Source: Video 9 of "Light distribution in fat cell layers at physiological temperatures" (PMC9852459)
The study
The authors model how light travels through layers of packed fat cells, and compare this with optical coherence tomography of human and porcine fat slices and with microscopy of abdominal fat in living, anaesthetised white male rats. They test heating, local compression and an optical clearing agent.

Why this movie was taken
It appears to belong to the rat fat microscopy. The caption gives only the number, so the exact condition is unsure: it may be untreated fat under white light, a green LED (517 nm) or a He-Ne laser (632.8 nm), or fat treated with hot saline (50 °C), pressed with a 200 µm fiber tip, or given PEG-300, a clearing agent. The fat was exposed by laparotomy and, for reflected-light views, laid on a steel surface and filmed with a monochrome camera and a 10x objective. No dye or genetic marker is described; grey level is light intensity. Single panel. The paper states recording at 25 frames per second; no clock or scale bar is visible in the supplied frames.

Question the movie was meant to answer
How is light distributed across living fat tissue, and does the pattern change during the recording?

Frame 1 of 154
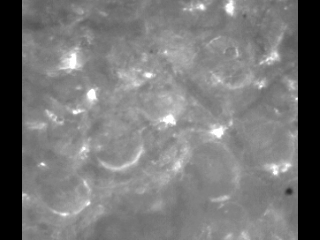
White fat is a packing of large, nearly spherical adipocytes, each filled by one triglyceride droplet that squeezes the cytoplasm and nucleus into a thin rim. Capillaries, collagen and watery interstitial fluid occupy the gaps. The droplet stores energy and, on demand, releases fatty acids to the blood; at body temperature its lipid is largely fluid. Because lipid has a higher refractive index than the surrounding water, each cell also acts as a small ball lens, bending light inside the tissue and reflecting some at its surface. The recording asks whether that light pattern holds steady; heating, compression or a clearing agent could alter it by changing lipid order, cell shape or index matching, but which condition applies here is unknown.

In this unlabelled view the adipocytes appear rounded, with several outlines still intact as smooth arcs and fairly even, grey interiors. Their rims shine along only part of the circumference, as expected where a curved lipid–water boundary is angled to return light to the lens. The most intense patches are compact and often lie beside or between cells; they are probably light focused by neighbouring adipocytes or scattered by membranes and collagen at the junctions. One frame cannot separate these, nor show lipid release or cell damage.

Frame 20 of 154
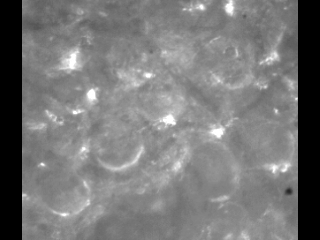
Blood is flowing through this fat. Between the adipocytes, a long dark band carries a pattern of dark and light stretches toward the intense patch at its end and on past it, into the gap between the large round adipocyte and its neighbour. Such steady one-way travel fits columns of red cells and plasma, dark because haemoglobin absorbs light and the cells scatter it. The pattern moves about 0.8 adipocyte diameters per second upstream and 0.5 beyond the patch, so the vessel probably widens, gives off branches or dips out of the focal plane. The beaded streak beside the intense patch lies on this path and rearranges from frame to frame, so blood crossing the light there probably makes it flicker.

A second dark band meets the first near the same patch but carries no moving pattern. It could be a shadowed gap between cells, or a vessel without visible flow.

The adipocytes keep their outlines, packing and main lit rims over this 0.6 s, with no sign of swelling, flattening or droplet melting. Moving blood therefore adds a rapidly changing component to an otherwise steady light field.

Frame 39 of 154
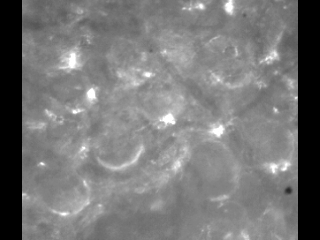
Blood keeps moving the same way but slightly more slowly, at about 0.7 adipocyte diameters per second on the way to the intense patch and 0.4 beyond it. In the gap beyond the patch, the part farther from it darkens over the first 0.3 s and then pales a little, while the part next to it becomes slightly paler. A dark stretch sliding downstream explains this better than a rise in blood content, because the same pattern can be followed along the band. The streak at the patch continues to fork and regroup as the pattern crosses it.

The vessel also branches. Upstream, a stem feeds both this channel and a slower side branch, which carries its pattern away at about 0.3 diameters per second. Dividing in the direction of flow is typical of the supply side of a network, so these are probably terminal arterioles or capillaries rather than collecting venules. In healthy fat each adipocyte touches at least one capillary (PMC13696947), which allows fuel delivery and fatty acid release, though that exchange is not visible here.

The adipocytes on either side keep their outlines and lit rims, so neither swelling nor compression is evident.

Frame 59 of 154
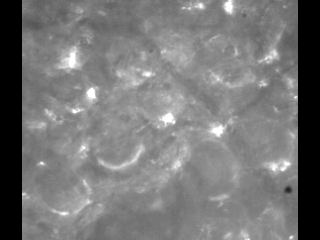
Blood continues in one direction along the vessel, recovering to about 0.9 adipocyte diameters per second in the first channel below the stem while staying near 0.4 beyond the intense patch. The gap beyond the patch changes only slightly in overall darkness, with mottling that moves downstream, as expected when red-cell-rich and plasma-rich stretches alternate. The side branch is slower, near 0.2 diameters per second, so the network shares its flow unequally.

One adipocyte beside the second, static band shows a different optical change: a compact glint loses about half its contrast, mostly within the first 0.4 s, and stays weak. A slight tilt of its lipid–water surface could do this without any lipid being lost, because a curved surface returns light to the lens only over a narrow range of angles. Nearby blood is a less likely cause, since no flow is detectable in that band. The adipocytes' outlines and main lit rims persist over this 0.7 s, so there is still no sign of widespread melting, compression or clearing.

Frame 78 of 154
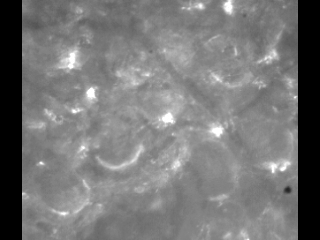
A red-cell-rich stretch probably enters the gap beyond the intense patch, which darkens next to the patch through the second half of this interval. The channel upstream of the patch does not darken with it and is, if anything, slightly paler midway. A shared rise in blood content or a common focus shift is therefore unlikely, and passage of an uneven column fits better. Flow keeps its direction and pace, about 0.8 adipocyte diameters per second below the stem and 0.5 beyond the patch, while the side branch stays slowest at about 0.2.

Where the vessel passes the intense patch, the streak scatters, regroups and splits again as the moving pattern crosses it. The small patch at the far end of the static band also breaks from a compact spot into several. Motion there is confined to the patch and does not run along the band, so a short vessel crossing at that point is possible.

The adipocytes keep their outlines and main lit rims. Light changes where blood moves while the lipid packing holds, so widespread melting, flattening or clearing remains unsupported.

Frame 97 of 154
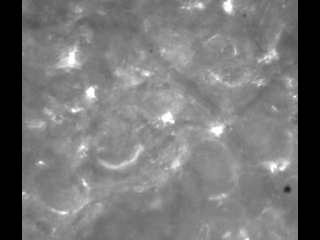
Blood speeds up. The pattern in the stem now moves about 1.2 adipocyte diameters per second, against 0.9 in the previous interval, and the channels before and beyond the intense patch quicken too. Because all segments change together, supply pressure or the width of an upstream vessel probably changed, but neither is visible here.

A second route becomes visible farther away. A small dark body crosses the intense patch above the left-hand adipocytes within about 0.3 s, moving away from the side branch and briefly parting the bright area. It is about a tenth of an adipocyte across, as expected for a single red cell (6.3 µm in rat, PMC10891711) or a small clump if these fat cells are some 60 µm wide.

Several adipocytes reflect light slightly differently without changing size or arrangement. The crescent rim of the large left-hand cell loses part of its upper left end and a faint arc appears just inside it, while the side rim of the cell below tightens into a compact glint. Small tilts of the lipid surfaces or a focus shift, perhaps from breathing, would explain this better than melting or lipid loss. Early heating, pressure or clearing effects cannot be excluded.

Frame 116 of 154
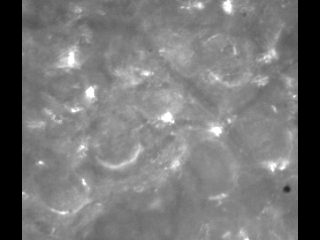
Blood holds its faster pace, with the stem at about 1.2 adipocyte diameters per second and the gap beyond the intense patch near 0.6. The gap becomes paler next to the patch around the middle of the interval, then partly darkens again, consistent with a plasma-rich stretch passing. The streak at the patch breaks into faint beads and re-forms as this moving pattern crosses it. The patch at the far end of the static band nearly vanishes midway, then returns broader and split into short strands.

The adipocytes' optical changes partly reverse, which favours small movements of their reflecting surfaces over any progressive change in the lipid. The faint arc inside the large left-hand cell's crescent fades in the first half of this 0.6 s interval, while the crescent keeps its shape. The glint on the adipocyte beside the static band, weak since about frame 59, regains much of its contrast. The cell below the crescent keeps its compact side glint. Heating or clearing would more likely push many cells the same way, though a weak effect could be hidden.

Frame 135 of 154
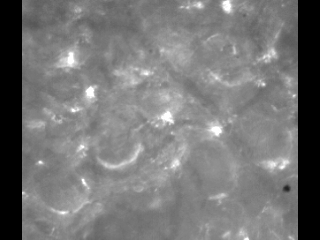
Blood speeds up again near the stem, to about 1.4 adipocyte diameters per second, and the side branch now runs at about 0.4, roughly double its pace around frames 59–78. The gap beyond the intense patch stays between 0.5 and 0.6. More of the extra flow therefore seems to enter the side branch, although speed alone cannot give volume without the vessel widths. The streak at the patch rearranges several times within the 0.6 s as the pattern passes.

Beyond the gap, the pattern also moves off to either side of the neighbouring adipocyte, at about 0.4 to 0.5 diameters per second, so the vessel probably divides again. One of these paths passes the bright reflection under that adipocyte, whose small lower spur comes and goes. Passing blood could cause this as well as tilt.

The glint beside the static band loses about half its contrast again. It had recovered only partly since its first fading, so reversible tilt remains likely but a slow decline is also present. Neighbouring adipocytes keep their outlines and the large crescent rim, so no tissue-wide melting, flattening or clearing is evident.

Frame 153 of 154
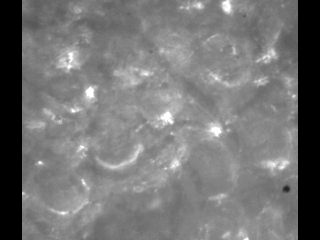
Blood flow ends the recording at its fastest, about 1.4 adipocyte diameters per second in the stem and 0.5 in the side branch, while the gap beyond the intense patch stays near 0.6. The streak at that patch goes on beading and regrouping as the pattern passes.

The clearest event is at the intense patch above the left-hand adipocytes. A small dark body appears on its bright centre, slides across at about 0.7 diameters per second and leaves after roughly 0.3 s, and a second follows in the last 0.1 s or so, parting the bright area around it. Both move the same way and measure about a tenth of an adipocyte across, so they are probably red cells, or small clumps of them, in a capillary continuing the side branch. Tilt or refocusing would not carry a compact shadow steadily across the patch.

The fat itself ends with its packing intact, and the crescent rim of the large left-hand cell persists. The adipocytes set a largely steady light pattern over about 5 s, while moving blood adds rapid local changes. No sustained melting, compression or clearing is visible.

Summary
White adipocytes store triglyceride in one large droplet each, supplied by small vessels in the gaps between them. Because lipid bends light more than water, each droplet also acts as a lens and a curved reflector. Over about 5.1 s (every sixth frame is a repeat, as when 25 frames per second are played at 30) the adipocytes kept their size, outlines and packing, and most lit rims and intense patches persisted. The tissue drifted by about a twentieth of an adipocyte diameter, slightly more on one side than the other.

Blood flowed throughout. A dark and light pattern travelled one way from a stem vessel, past an intense patch and into the gap beside the large round adipocyte, with a slower side branch leaving the stem and further division downstream. This diverging layout suggests terminal arterioles or capillaries. Stem speed was about 0.8 to 0.9 adipocyte diameters per second until about 2.6 s, then rose to about 1.4, while the side branch ended near 0.5. A second dark band meeting the vessel showed no flow. Small dark bodies, probably red cells or clumps, crossed the upper left patch, clearly near 2.7 s and twice after 4.7 s.

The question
The movie answers this partly. Light is unevenly distributed: partial rims mark curved lipid surfaces, and compact intense patches lie beside or between cells, against fairly even cell interiors. Frames 1, 39, 78, 116 and 153 show that this overall pattern persists. It changes rapidly along the flowing vessels throughout, in the upper left patch around frames 80–85 and 141–153, and in some adipocyte reflections around frames 39–135. The brightest one per cent of the field dimmed by about 5%, with the upper left patch among the strongest, while typical brightness fell by only about 1%. None of this shows sustained, tissue-wide melting, flattening or clearing. The recording cannot separate focused from scattered light, measure light at depth, or identify the treatment. A response that was slow, or complete beforehand, would be missed.

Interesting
1. Moving blood modulates light in living fat. The pattern can be followed along the vessel, and the streak beside the intense patch flickers where it crosses. Confidence in flow and its direction is high; confidence that red cells cause the contrast is moderate. A companion recording of packed fat (Supplementary Video 8) gave no such travel. Brief vessel occlusion should stop the flicker, and if haemoglobin darkens the vessels, contrast should be stronger at 517 than 632.8 nm.

2. Flow speeds up by roughly half in the stem and about doubles in the side branch, but changes little beyond the intense patch. A changing upstream arteriole or altered resistance downstream could redistribute it. Confidence in the speeds is moderate to high, and in a cause low. Labelled red cells, vessel diameters and arterial pressure would test it.

3. A small ring with one lit edge persists within the upper right adipocyte's outline in all five frames. It could be a secondary lipid droplet, a nucleus at the rim, or an overlying cell. Confidence in its identity is low. Confocal stacks with neutral-lipid and DNA dyes would distinguish these.

4. Individual reflections fade and partly return while cell outlines persist, notably the glint beside the static band, which nevertheless ends weaker than it began. Breathing may tilt lipid surfaces, and the tissue shows a slight back-and-forth movement near 1.2 per second. Confidence is low to moderate, because changing illumination could do the same. Recording with respiratory and cardiac signals, including a brief ventilator pause, would test it.

